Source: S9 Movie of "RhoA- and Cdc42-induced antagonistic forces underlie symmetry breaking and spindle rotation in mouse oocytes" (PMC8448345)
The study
The authues film living metaphase II mouse oocytes (OF1 strain), activated with ethanol to resume meiosis II without sperm, and ask what forces act on the spindle and on the two separating sets of sister chromatids ("DNA clusters").

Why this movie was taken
Nocodazole, which blocks microtubule polymerization, was used at a low dose to mildly perturb the spindle during the division. The label says it was added at t = 22 min. One oocyte is shown in two panels. Left: eGFP-MAP4 (green, microtubules) and H2B-mCherry (yellow, DNA). Right: brightfield, single confocal plane, with H2B-mCherry in yellow. Fluorescence is a maximum projection of 20 planes. White circles mark manually tracked cytoplasmic particles; the red lines appear to be their tracks. Coloured arrows, where present, are particle image velocimetry vectors, coloured by speed; the arrow at top right is a 0.4 µm/min reference. One frame every 2 min, clock 0 to 108 min, 37°C. Scale bar 10 µm.

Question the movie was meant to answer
After low nocodazole is added, how do the DNA clusters, the spindle and the cytoplasmic particles move relative to each other and to the cell cortex?

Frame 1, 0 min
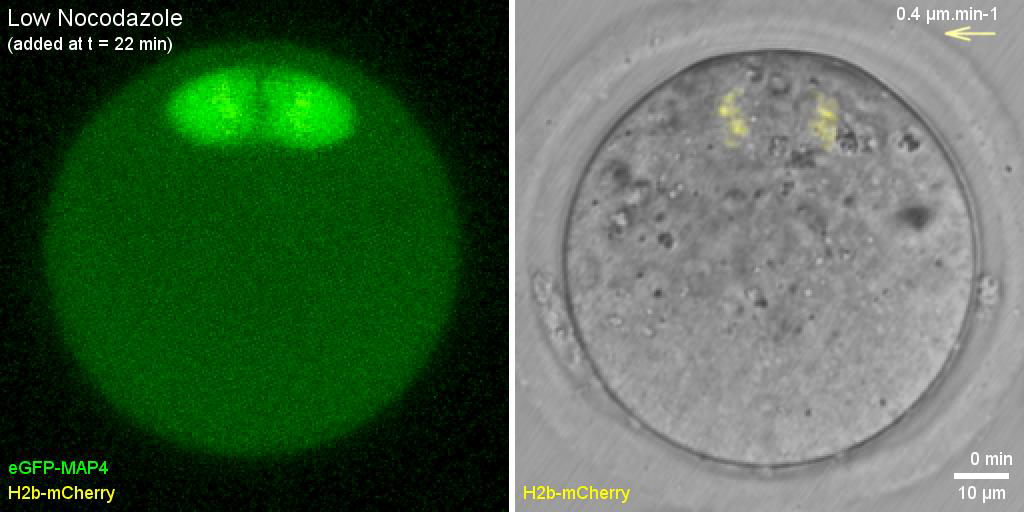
This mouse oocyte has already left metaphase II and is in anaphase. The H2B-mCherry-marked sister chromatids form two clusters about 17 µm apart, inside a barrel-shaped, acentrosomal spindle labelled by eGFP-MAP4. The spindle still lies roughly parallel to the nearby cortex, so both clusters are about equally close to it, and the cortex shows no bulge or furrow. MAP4 is weaker in a narrow band between the clusters. This is probably the midzone, where densely bundled antiparallel microtubules and their crosslinkers may limit MAP4 binding. Diffuse MAP4 signal fills the rest of the cell without resolvable asters.

In mouse oocytes generally, the spindle then rotates so that one cluster is extruded in the second polar body while the other stays in the egg. Chromatin close to the membrane signals through Ran-GTP to polarize cortical actin and myosin. Cortical contraction, actin-driven cytoplasmic flow and spindle elongation can all exert force on the clusters, but actin is not labelled here.

Nocodazole is not added until 22 min, so this is the untreated state. A mild loss of microtubule polymerization will test how far the movement of clusters toward or away from the cortex depends on an intact spindle, with cytoplasmic particles reporting flow around it.

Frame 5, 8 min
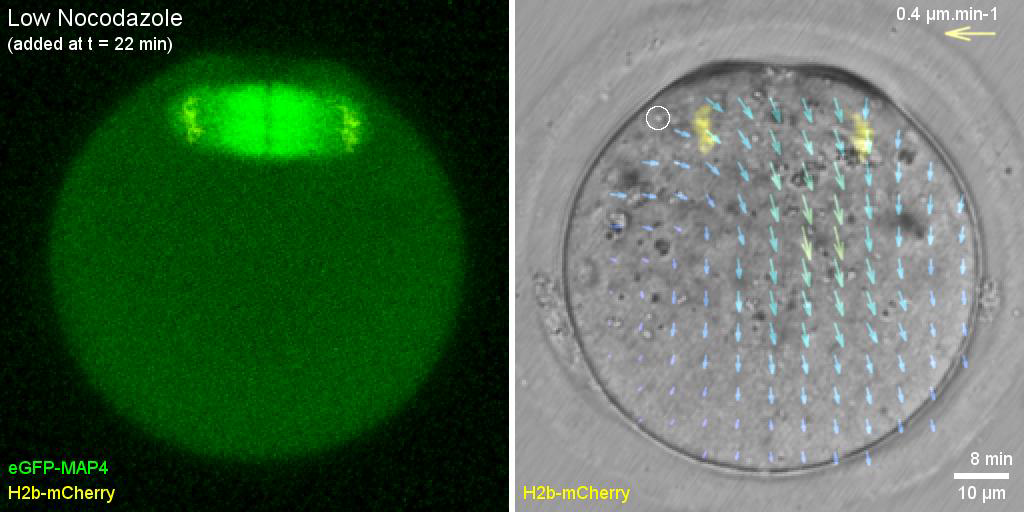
The sister chromatid clusters have moved apart mainly by anaphase A. The distance between them grew from about 17 to 29 µm, slowing toward the end, while the spindle stayed near 35 µm long. The clusters have therefore travelled through the spindle to its ends, probably as kinetochore microtubules shortened. MAP4 has become concentrated between them, consistent with bundling into a central spindle. The weak band has narrowed to a thin line, which supports antiparallel overlap at the midzone.

The cortex flattened over the spindle by 6 min, and by 8 min it dips shallowly above the midzone between two low bulges, one near each cluster. This is probably early furrowing, with actomyosin polarized by both chromatin clusters. The spindle has shifted a few micrometres inward but not clearly rotated. Cytoplasm beneath it moves inward at up to roughly 0.3–0.4 µm/min, as if pushed by cortical ingression, although slight whole-oocyte drift may contribute. Nocodazole is still absent.

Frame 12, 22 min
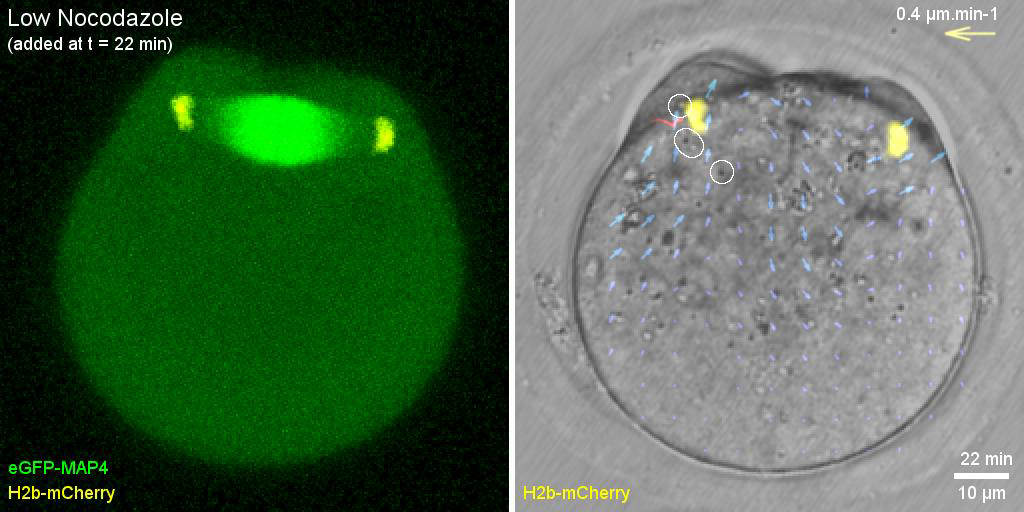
The oocyte has started to break symmetry, but the spindle has not rotated far. One end, that of the first cluster, tilted outward by about 10° at 16 min, then eased back to about 7°. Over that end the cortex has risen into the larger of two bulges, with a notch between them, so both clusters are probably still polarizing cortical actomyosin. The tilt gave the first cluster only a brief lead: it was the nearer to the cortex at 14–16 min, but its bulge then rose away from it, and by 22 min it lies about 9 µm from the edge against 7–8 µm for the second.

The sister chromatid clusters have compacted and moved from 29 to about 37 µm apart, at a slowing rate. This exceeds the earlier spindle length, so anaphase B-like elongation now contributes. MAP4 has thinned near the clusters and gathered into a central spindle about 24 µm long, suggesting that polar microtubules are disassembling. The midzone line is invisible at 22 min, but the central MAP4 signal is saturated then, so this is no evidence that the overlap zone was lost.

Inward cytoplasmic flow peaked at 10–14 min, then faded, leaving weaker streams toward the bulges. A tracked particle moved inward about 4 µm toward the first cluster while that cluster shifted slightly outward, so bulk flow alone did not carry it. These changes precede nocodazole.

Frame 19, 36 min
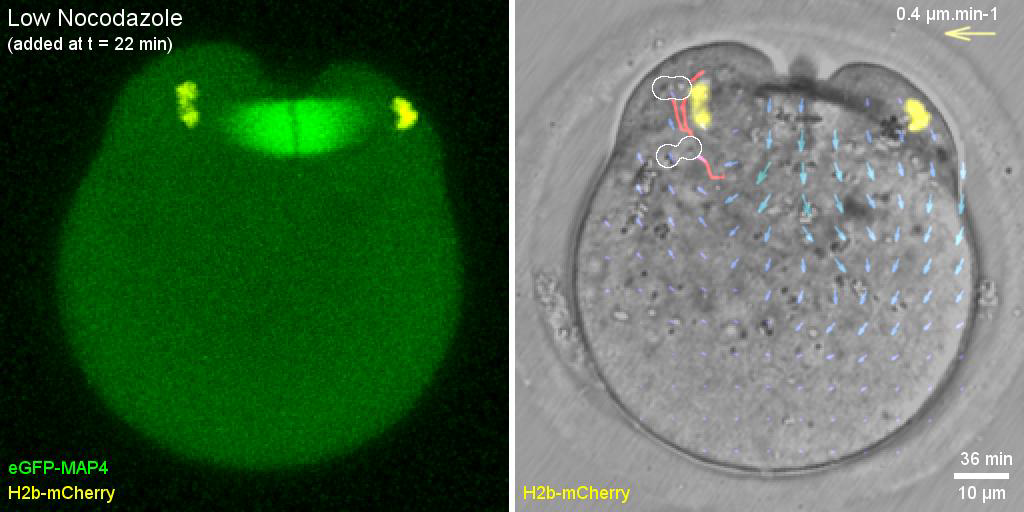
The early tilt is fading, and the cortical advantage has passed to the second sister chromatid cluster. The second cluster moved outward about 5 µm, so spindle tilt fell from about 7° to 2–3° and the cluster now lies only 3–4 µm from the cortex of its bulge, while the first stays 8–9 µm deep. The second bulge now rivals the other. Both clusters probably still polarize cortical actomyosin, but the second is closer to the membrane that its signal must reach.

As the furrow between the bulges deepens over the midzone, cytoplasm beneath it again flows inward, at roughly 0.2 µm/min. Beside the first cluster, tracked particles moved up to about 10 µm toward its bulge and passed the chromatin, which advanced only 1–2 µm. The spindle probably still restrains this cluster. The cluster has lengthened along the flow into two lobes, perhaps through drag or pulling, although reorientation could look similar.

The clusters separated only from 37 to 40 µm. The central spindle thinned from about 13 to 11 µm and lost MAP4 signal, while its midzone line is clear from 26 min. Normal late-anaphase disassembly could do this, but in one untreated oocyte of the same study (S2 movie) the central spindle did not thin before the furrow pinched it, so mild nocodazole action is the likelier reading.

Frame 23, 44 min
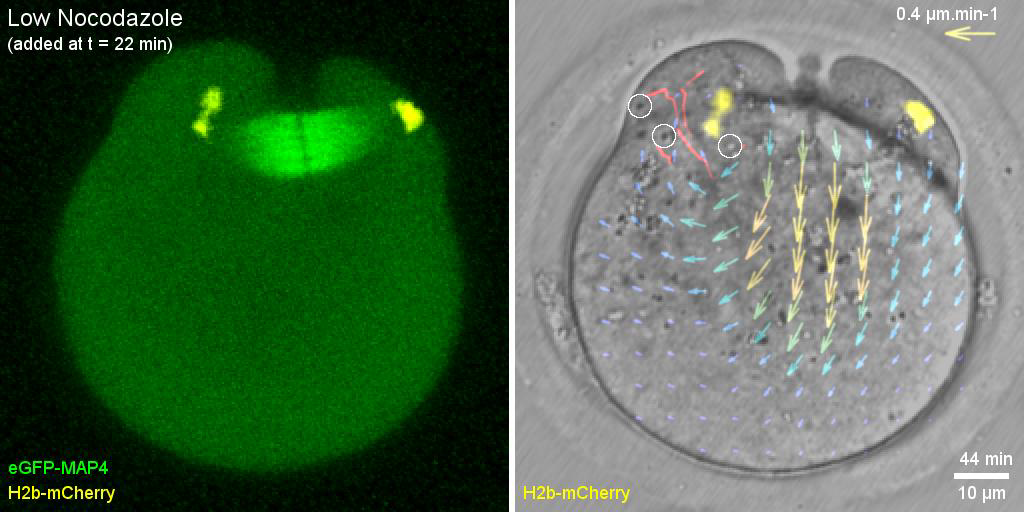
The deepening furrow is probably pushing the central spindle into the oocyte: its midzone has sunk about 3 µm, and inward flow beneath it doubled by 40–44 min to about 0.4 µm/min. The flow now reaches past mid-cell and partly turns toward the first cluster's side.

The sister chromatid clusters have drawn together, from about 40 to 37 µm, because the first cluster retreated 3–4 µm toward the spindle, mostly after 42 min. A particle between them moved about 2 µm the opposite way, and particles in the bulge drifted toward or along the cortex. Local flow therefore did not simply carry this cluster; remaining microtubule links may be dragging it after the spindle, though chromatin-driven cortical forces could also act.

The central spindle has tilted about 7°, its first-cluster end deeper, while the line between the clusters stays nearly level, so coupling looks flexible. MAP4 is dimmer but the spindle remains about 25 µm long: nocodazole has weakened it at most, without dismantling it. Both bulges persist.

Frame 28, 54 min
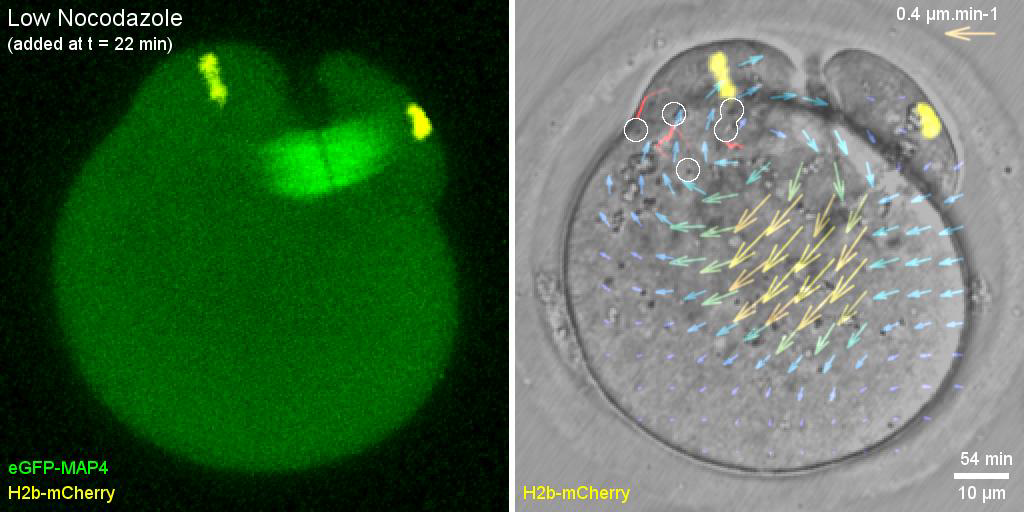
The first sister chromatid cluster has broken away from the spindle's motion. After pausing until 46 min, it moved about 6 µm outward, reaching roughly 1 µm/min by 50–54 min, and now nearly touches the cortex of its bulge. Meanwhile the MAP4-marked central spindle sank another 3–4 µm, shifted toward the second cluster and tilted further, its first-cluster end deepest. The gap from that end to the first cluster roughly doubled, so microtubule links there have probably released or become too weak to drag it, as I suggested at 44 min. The second cluster stayed close to its end.

The cytoplasm now circulates asymmetrically: inward flow veers beneath the spindle to the first cluster's side, then turns outward into its bulge. Particles beside this cluster also moved outward, but only about 3–4 µm, so flow may assist while a cortical pull or another force adds to it. Another slid inward along the cortex, suggesting return flow.

The central spindle remains about 24 µm long, so nocodazole may have loosened its coupling without dismantling it.

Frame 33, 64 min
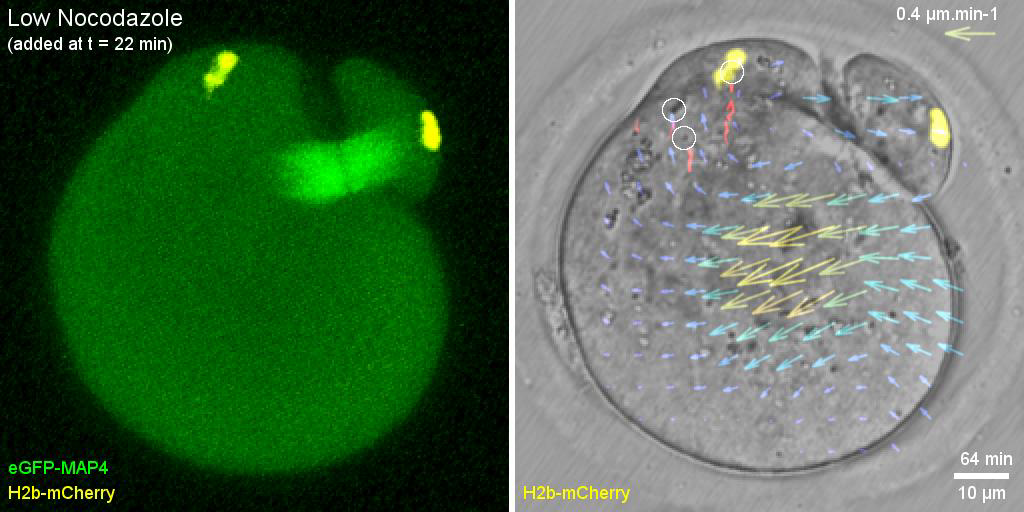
The oocyte is now closing the furrow asymmetrically around the second sister chromatid cluster, probably committing it to the polar body. A cleft has sharpened on the far flank of this bulge, mainly from 58 min, so the bulge is pinched from both sides, with the central spindle crossing the neck. The second cluster and spindle both moved about 3 µm outward into it. That end is therefore probably still coupled, or both are carried together. The first bulge's outer shoulder is smoothing out, consistent with its fate as the egg side.

The strong inward flow, still about 0.4 µm/min, has swung to run sideways from the new cleft, as if displaced by its ingression, while flow into the first bulge weakens. There, one particle travelled about 7 µm outward and caught up with the first cluster, which advanced only 1–2 µm and turned obliquely; contact with the cortex probably stopped it.

The MAP4-marked central spindle keeps its midzone line and is about 23 µm long, so low nocodazole has not dismantled it, and the neck is not yet severed.

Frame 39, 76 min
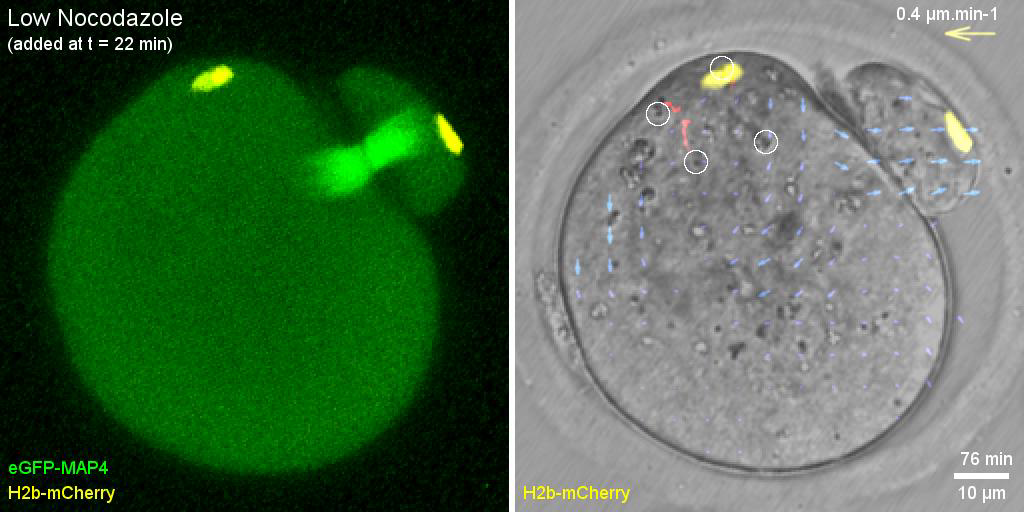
The furrow has closed onto the central spindle, turning the second bulge into a distinct second polar body. The MAP4-marked spindle, nearly parallel-sided at 64 min, acquired a clear waist at its midzone line from about 68 min. The waist narrowed from about 9 to 6 µm, probably as an actomyosin ring bundled the microtubules toward a midbody. The spindle is still about 22 µm long and crosses the neck, so low nocodazole has not prevented midzone assembly, and abscission is not evident.

Flow supports this link: the sideways stream stayed near 0.4 µm/min until about 68 min, then largely died away by 74–76 min, as expected once ingression displaces little more cytoplasm. Weak outward motion persists in the polar body, and a faint inward stream has appeared along the lateral cortex on the first cluster's side.

The spindle tilted to about 30° and moved outward with the second sister chromatid cluster, which advanced 3–4 µm. The first cluster's bulge sank by 2–3 µm, and the cluster moved about 2 µm inward and sideways with it, turning nearly parallel to its cortex but staying about 4 µm from the edge. It therefore follows the cortex rather than the spindle. Its neighbouring particle stayed beside it, consistent with cortical contact having ended transport. Cluster separation rose from about 39 to 44 µm, mainly through polar body movement, so this needs no spindle lengthening.

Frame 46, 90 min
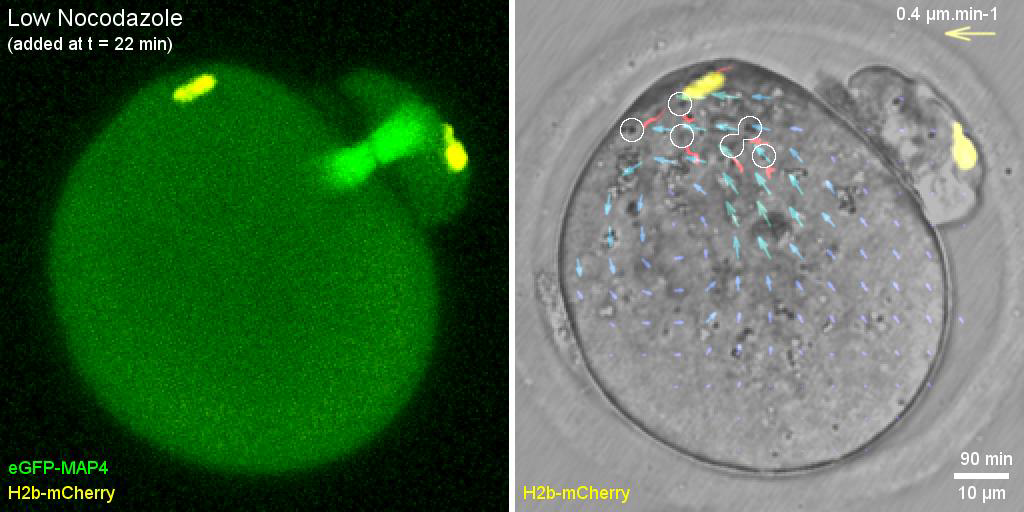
The first sister chromatid cluster, now on the egg side, slid about 4 µm along its cortex away from the polar body, mostly by 86 min, as its bulge broadened and flattened. It stayed about 4 µm from the edge throughout. A tracked particle ahead of it near the same cortex moved about as far by 86 min, while the inward stream along that lateral cortex strengthened. The cluster, the cortical cytoplasm and perhaps the cortex itself therefore probably moved together at first.

From about 84 min this became a fuller circulation. Cytoplasm rises toward the first cluster at roughly 0.2 µm/min, turns sideways beneath it and returns inward along the lateral cortex; other tracked particles moved 3–5 µm along these paths. Because it built up after furrow ingression had largely ended, and because metaphase II oocytes in the same study (S3 movie) show a similar rise toward cortical chromatin with lateral return, it is probably actin streaming organized by cortical chromatin. The bulge's relaxation could have started the lateral stream.

Cluster separation rose from about 44 to 48–49 µm while the MAP4-marked spindle kept its length, about 22–23 µm, so spindle elongation did not drive it. The second cluster also shifted about 3 µm along the polar body membrane and became more compact by 90 min, with a thin extension. The pinched spindle still crosses the neck, its egg-side half thinning, so abscission is not evident.

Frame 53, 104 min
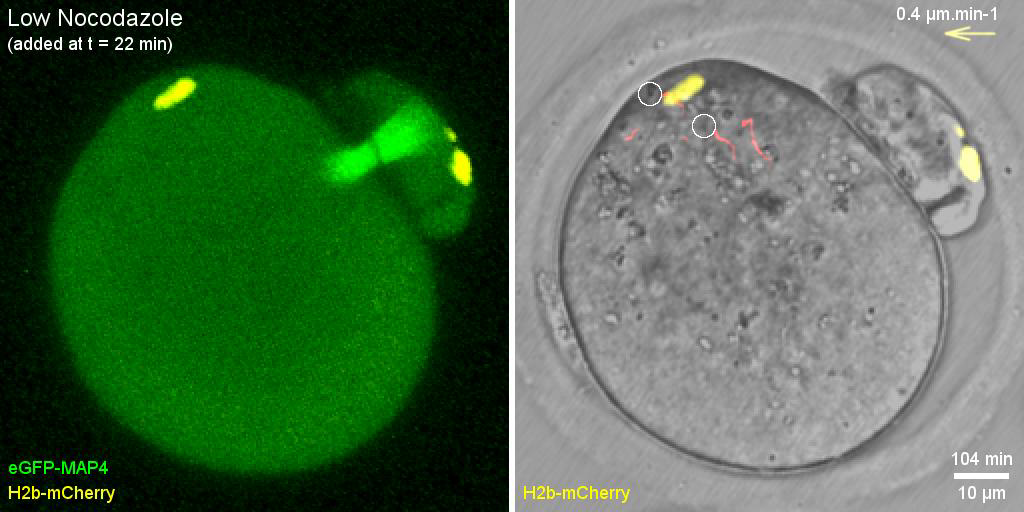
The first sister chromatid cluster, committed to the egg, is moving with the flow around it but more slowly. It slid another 4 µm or so along the cortex, away from the polar body, at about 0.26 µm/min on average, still about 4 µm from the edge. A neighbouring cortical particle travelled about 6 µm the same way, roughly 0.4 µm/min, gaining on the cluster, and a deeper one moved about 6 µm obliquely toward it. Streaming toward the cluster persisted near 0.2 µm/min and turned sideways beneath it by 100 min (no vectors are shown after that), while the lateral inward return weakened. Drag by actin-driven flow could move a cluster that is partly held at the cortex; a moving cortex could also carry it.

Cluster separation rose from about 49 to 53–54 µm, yet the MAP4-marked spindle stayed near 22–23 µm and pinched at the neck, so elongation again cannot explain it. Abscission is not evident. The polar body remodelled its clear lobe, while its cluster shifted 2–3 µm along the membrane. The cluster's thin extension drew out into an H2B spot on a faint thread that is resolved in some frames and not in others, so complete separation cannot be claimed.

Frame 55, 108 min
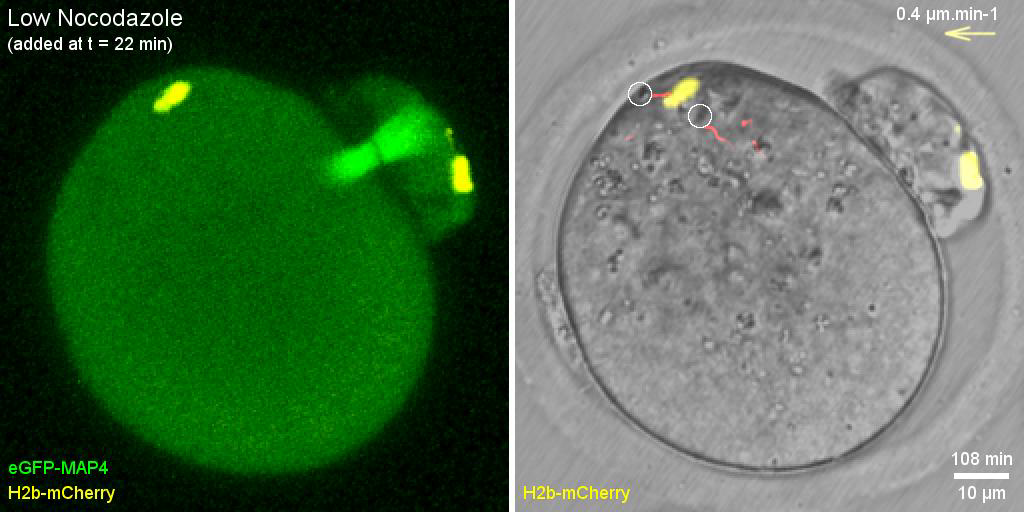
The first sister chromatid cluster is still creeping along the egg cortex while nearby cytoplasm overtakes it. It moved about 0.7 µm in 4 min, close to 0.2 µm/min and only slightly slower than before, while the oocyte itself stayed still. The cortical particle moved nearly 2 µm further ahead, and the deeper one about 2 µm toward the cluster's inner face. This supports a cluster dragged along the cortex against some resistance, rather than one fully anchored or freely carried, although 4 min is short and no flow vectors are shown.

Cluster separation rose only to 54–55 µm, with both clusters contributing: the second slid 1–2 µm along the polar body membrane and became blockier. The faint thread to its H2B spot is visible again. The polar body's clear lobe shrank, consistent with an active cortex.

The MAP4-marked spindle, about 22 µm long, still crosses the neck with its midzone line 86 min after nocodazole. Both clusters ended apart from it, at the cortex, so late separation did not require spindle elongation; abscission is not evident.

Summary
After ethanol activation, this oocyte separated its sister chromatids on an acentrosomal spindle, then used its cortex to decide which set to discard. Anaphase moved the clusters from 17 to 37 µm apart by 22 min, before nocodazole, while a furrow and two bulges, probably induced by chromatin near the cortex, formed over the spindle. The second cluster then approached its cortex, from 7–8 to 3–4 µm by 36 min, while the first stayed 8–9 µm deep. As the furrow deepened, inward cytoplasmic flow strengthened and the MAP4-marked central spindle sank and tilted (36–54 min). The first cluster was briefly drawn inward (42–44 min), then broke from the spindle's motion and reached its cortex by about 54 min. The furrow closed around the second cluster, and the spindle pinched from about 68 min to form the polar body neck. A stream along the egg's lateral cortex appeared by 76 min and grew into a circulation toward the egg-side cluster from about 84 min. By 108 min the clusters were 54–55 µm apart, with a roughly 22 µm midzone-bearing spindle still crossing the neck. Abscission was not evident.

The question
The movie answers descriptively, but only partly on cause. After nocodazole, the central spindle moved inward with the flow beneath the furrow, while particles beside the first cluster moved outward (36–54 min). That cluster first lagged, even retreating, then moved outward faster than nearby particles (46–54 min) and ended at the cortex; its gap to the spindle end grew from about 4 µm at 22 min to 20 µm at 54 min and 31 µm at 104 min. The second cluster stayed near the cortex of its bulge and entered the polar body. Late separation (90–108 min) occurred at nearly constant spindle length. In one untreated oocyte of the same study (S2 movie), the egg-side cluster instead stayed 5–7 µm from the spindle end and sank to about 15 µm from the cortex, and separation peaked near 37 µm. The contrast fits opposing inward furrow-driven and outward, probably actin-driven, forces, with loosened microtubule links letting the cluster escape; in mouse eggs the cortical cap also protrudes without spindle microtubules [PMC3179692]. One treated and one untreated oocyte, without an actin label here, make nocodazole the likely but not proven cause.

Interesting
1. The early leader lost. The first cluster's end tilted outward and had the larger bulge at 16–22 min, yet this cluster stayed in the egg. The second was already slightly nearer the cortex by 20–22 min, before the drug could act, and reached it first. Distance to the cortex may matter more than tilt or bulge size. The reversal is clear, its cause uncertain. Test: compare many untreated and treated oocytes while imaging active RhoA, Cdc42 and myosin.

2. Streaming toward the egg-side cluster began from about 84 min, after furrow-driven flow died away, and resembles the flow in metaphase II oocytes (S3 movie). A cortical particle moved at about 0.4 µm/min while the cluster slid at 0.2–0.3. Cortical chromatin may organize a second, actin-driven flow that drags it against cortical resistance. The flow and the lag are clear, the resistance moderately likely. Test: image F-actin and inhibit Arp2/3 after 76 min; follow longer to see whether the cluster moves inward.

3. The polar body cluster formed an H2B extension, then a spot joined, at least at times, by a faint thread (90–108 min). This could be a stretched or lagging chromatid, or chromatin deformation. The shape is clear, its identity uncertain. Test: label centromeres and count chromatids at higher resolution, with and without nocodazole.

